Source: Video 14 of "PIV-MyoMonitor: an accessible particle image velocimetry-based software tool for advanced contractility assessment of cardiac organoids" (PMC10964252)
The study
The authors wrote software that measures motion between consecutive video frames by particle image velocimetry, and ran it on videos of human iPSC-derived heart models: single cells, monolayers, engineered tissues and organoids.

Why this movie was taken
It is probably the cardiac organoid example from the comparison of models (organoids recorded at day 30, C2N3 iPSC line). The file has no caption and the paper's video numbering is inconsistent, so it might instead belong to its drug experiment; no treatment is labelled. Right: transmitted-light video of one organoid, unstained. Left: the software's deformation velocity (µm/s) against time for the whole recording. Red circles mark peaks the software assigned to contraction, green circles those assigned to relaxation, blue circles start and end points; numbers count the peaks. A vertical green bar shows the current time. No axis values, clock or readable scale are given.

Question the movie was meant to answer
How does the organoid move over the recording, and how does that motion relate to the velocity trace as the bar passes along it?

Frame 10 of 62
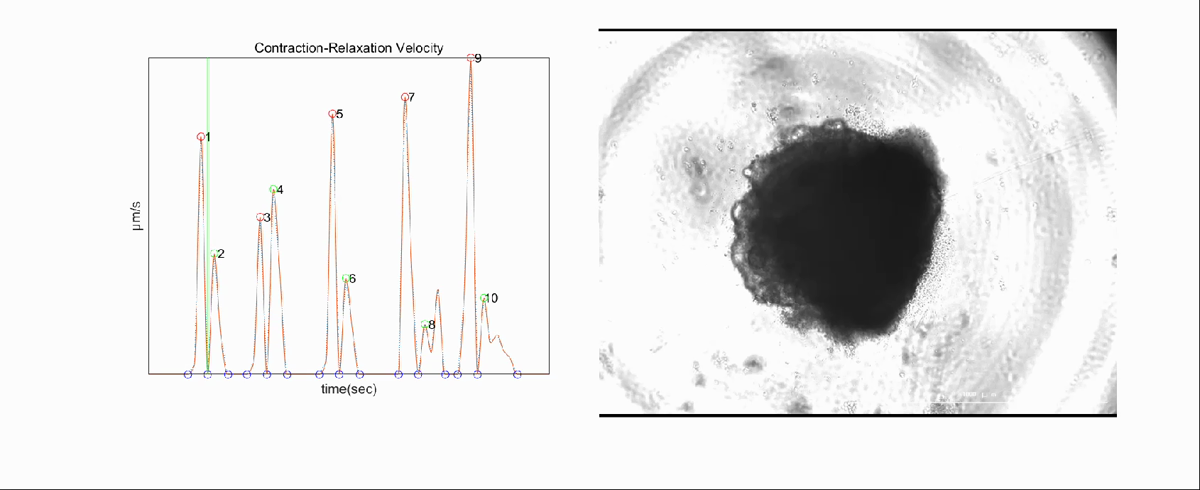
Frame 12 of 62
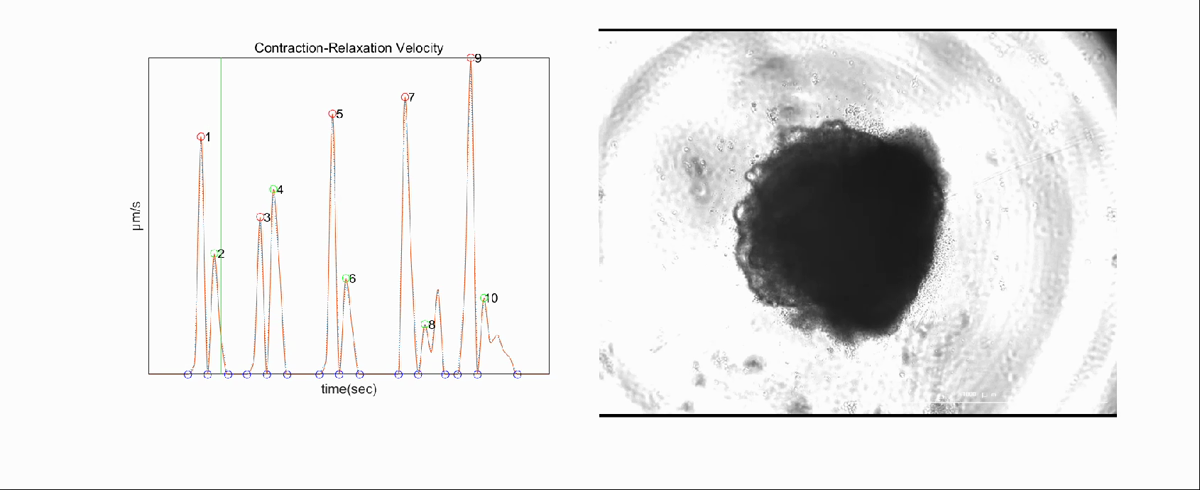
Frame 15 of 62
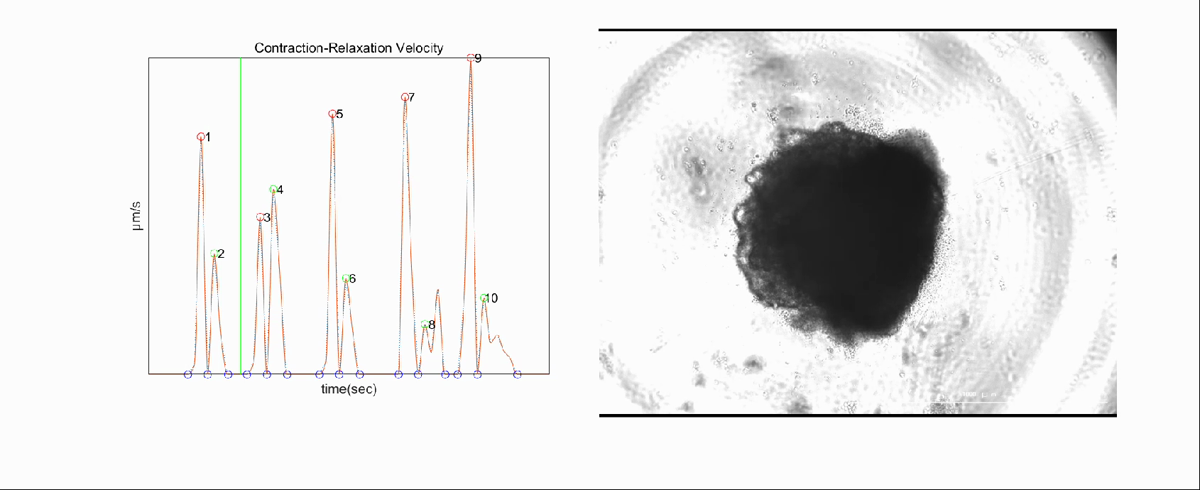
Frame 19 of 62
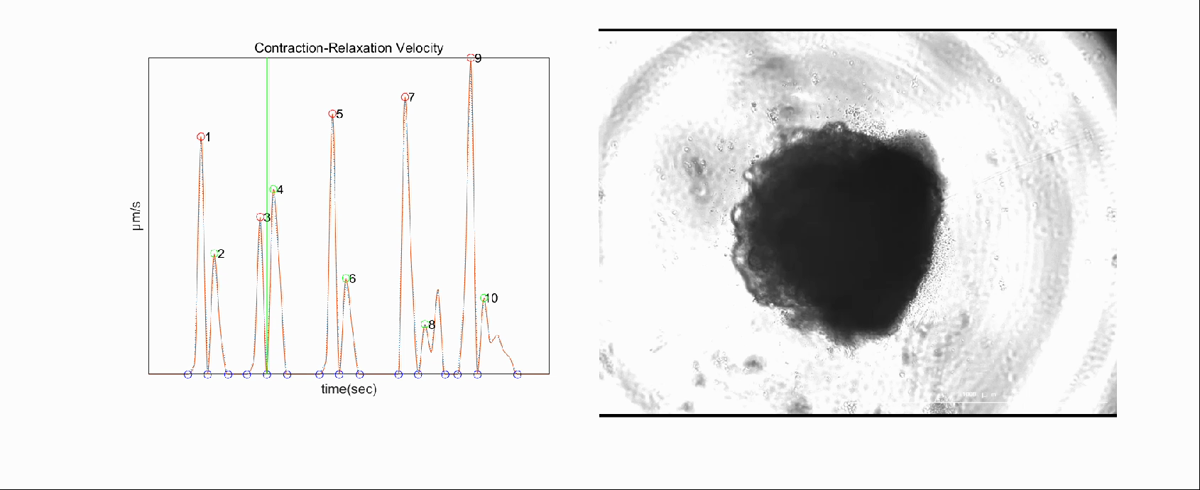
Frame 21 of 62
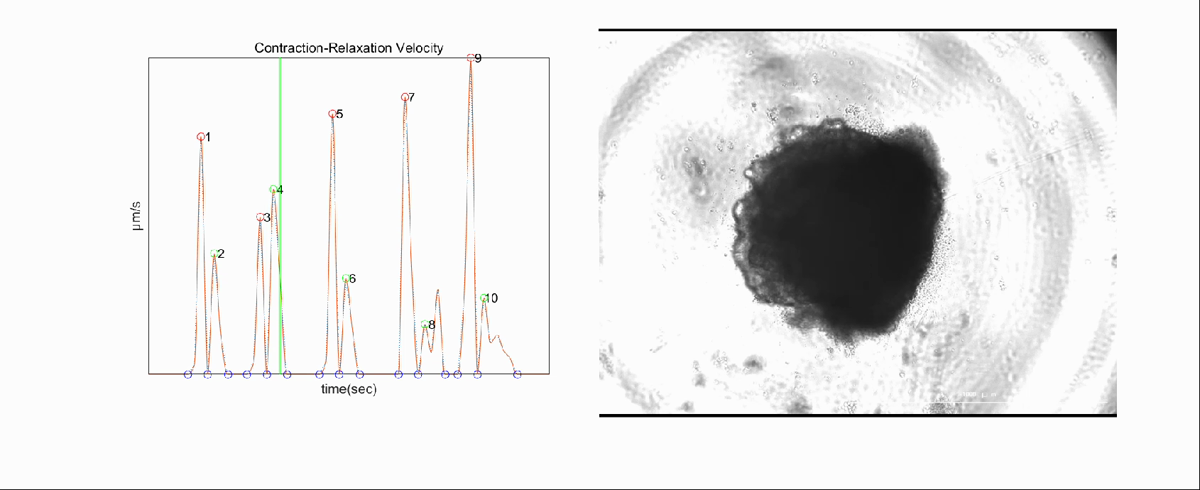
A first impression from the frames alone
Each beat traces a loop instead of going out and back along one line. Seen: in beats 2, 4 and 5 the body first shifts toward the scalloped side (frames 19, 39, 50), then swings toward the upper edge (21, 41, 51). After beats 1 and 3 the sideways part returns first (12, 32) while the upper edge stays raised, and settling toward the lower tip comes later. Nearby debris stays put. Inference: either regions contract and release out of step, or sideways and upward movements have different mechanical time constants, as when a tilted body sinks slowly. A speed-only trace carries no direction, so it cannot show this loop. The loop's area and sense of rotation could describe coordination within an organoid without dye.

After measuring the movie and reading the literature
Beating heart organoid kicks, then slowly moves back
In all five complete beats, this one lab-grown heart organoid squeezes and shifts sideways, jumps upward in the picture, springs back sideways within a few frames and then creeps down over about half a second at constant outline area, so its path is a repeatable clockwise loop that the paper's speed graph does not show.

The tests that would settle the cause (side view, calcium imaging, faster camera) cannot be run here, and the one replication test of my mechanism, in Video 7, came out against it. What follows about cause concerns one organoid.

The loop itself is solid. Tracked as one body, the organoid moves about 2.3 px sideways and 3.8 px up and down each beat, against at most 0.17 px for fixed debris. It goes left while still low, then up, returns right, and then sinks. Five of five complete beats enclose a clockwise loop of 3.0-4.2 px2; debris loops stay under 0.005 px2. Outward positions lie 1.5-1.7 px from the return path. The apparent difference between beats 2, 4, 5 and 1, 3, 6 is mostly when the camera caught them. Only 41-44 of 62 images are distinct, so loop area and corners are rough, and six of 36 rim landmarks turn the other way.

Outline area, measured separately, falls 1.45% during contraction. Sideways position follows it (r = 0.98); vertical position does not (r = 0.36). During the slow descent area stays at its resting value, and the motion is 82-84% translation, with a time constant of roughly 0.4-0.8 s. So the squeeze and sideways shift end before the descent does. That the descent is passive settling of a free body is inferred. Against it, 12-16% of the descent is non-rigid, with about 0.7% vertical compression, and my well-centre estimate did not support sliding. Regions out of step may shape the first phase, which is 38-46% non-rigid.

Two of two other organoids tracked also loop repeatably: Video 7 clockwise, Video 15 narrowly anticlockwise in three of three beats. Video 7 has little slow settling and no positive area-sideways link (r = -0.57); area was not tested in Video 15.

Fig. 3D shows this recording as speed only and the text reads its 'single contraction and relaxation peaks' as synchrony. All five valleys separating 'contraction' from 'relaxation' coincide with repeated images of zero motion. Peak 4, labelled relaxation, is the upward half of the kick. I did not rerun the software, but this sampling fault may matter more to users than the loop.

Tracked rat epicardium shows a conserved 'hysteresis loop' every beat. I found no free-organoid version in limited searches. This is a new case of a known kind, useful mainly as a caution about speed-only traces.

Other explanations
1. Regions contract and release out of step (activation wave): supported by the large non-rigid part of the first phase and the opposite loop sense at six upper-left/top landmarks; against it as the main cause, the slow limb is mostly translation at constant area. It may well shape the first, leftward phase. About 25% as main cause; untestable at 6 distinct images per second.
2. Slow viscoelastic relaxation of the tissue: predicts outline area recovering with y; area is already at rest (28472 early, 28468 late). Shape change at constant area, as the 0.7% vertical compression hints, is not excluded. About 13%.
3. Artefact of sampling, blending, repeats or stage motion: debris is still; repeats only add coincident points; outward positions lie beyond both neighbouring states in x, and a two-image mix leaves most of the change unexplained (residual 12.0 of 15.2, 11.4 of 13.5, 12.0 of 13.9). About 2% for the existence of the loop.

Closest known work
Nearest: PMC5387404 (opened): a video marker on the beating rat heart shows for every beat a well-conserved contraction-relaxation trajectory, 'a kind of hysteresis loop', attributed to viscoelasticity. Same: conserved loop-shaped beat path from video. Different: whole attached heart, up to 500 fps, another proposed cause. It warns that <=25 fps loses trajectory detail by aliasing. Left as new: the loop in a free organoid (3 organoids) and, in one of them, a sideways part locked to area with a slow part at constant area.
PMC10799933 (opened, passages): the same tracker family applied to cardioids; passages returned gave timing and amplitude comparison, no loop or settling; not read in full.
PMC10643565 (opened, passages): cardiomyocyte clusters in gel give different traces by depth and viewing angle; no loop of a free body.
PMC7511828 (opened, passages): in monolayers, contraction and relaxation motion are arranged differently in space and depend on pacing site.
PMC5583397 (abstract only): separates active contraction from passive elastic deformation.
PMC5618030 (abstract only): video beat tracking in cardiac organoids.

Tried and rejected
Well-centre estimate by voting on the well's rings, to test sliding toward the bottom: weak vote, did not match. Phase folding to rebuild a finely sampled loop: period 10.01 frames, so phase hardly advances and the fold adds little. Frame-blend and duplicate artefacts as the source of the loop. A single sense of rotation for the whole rim: 28 clockwise, 6 anticlockwise, 2 mixed. Transfer of the area-x link and slow settling to Video 7: failed. Automatic reading of trace heights failed and was replaced by overlaying frame positions on the plot.

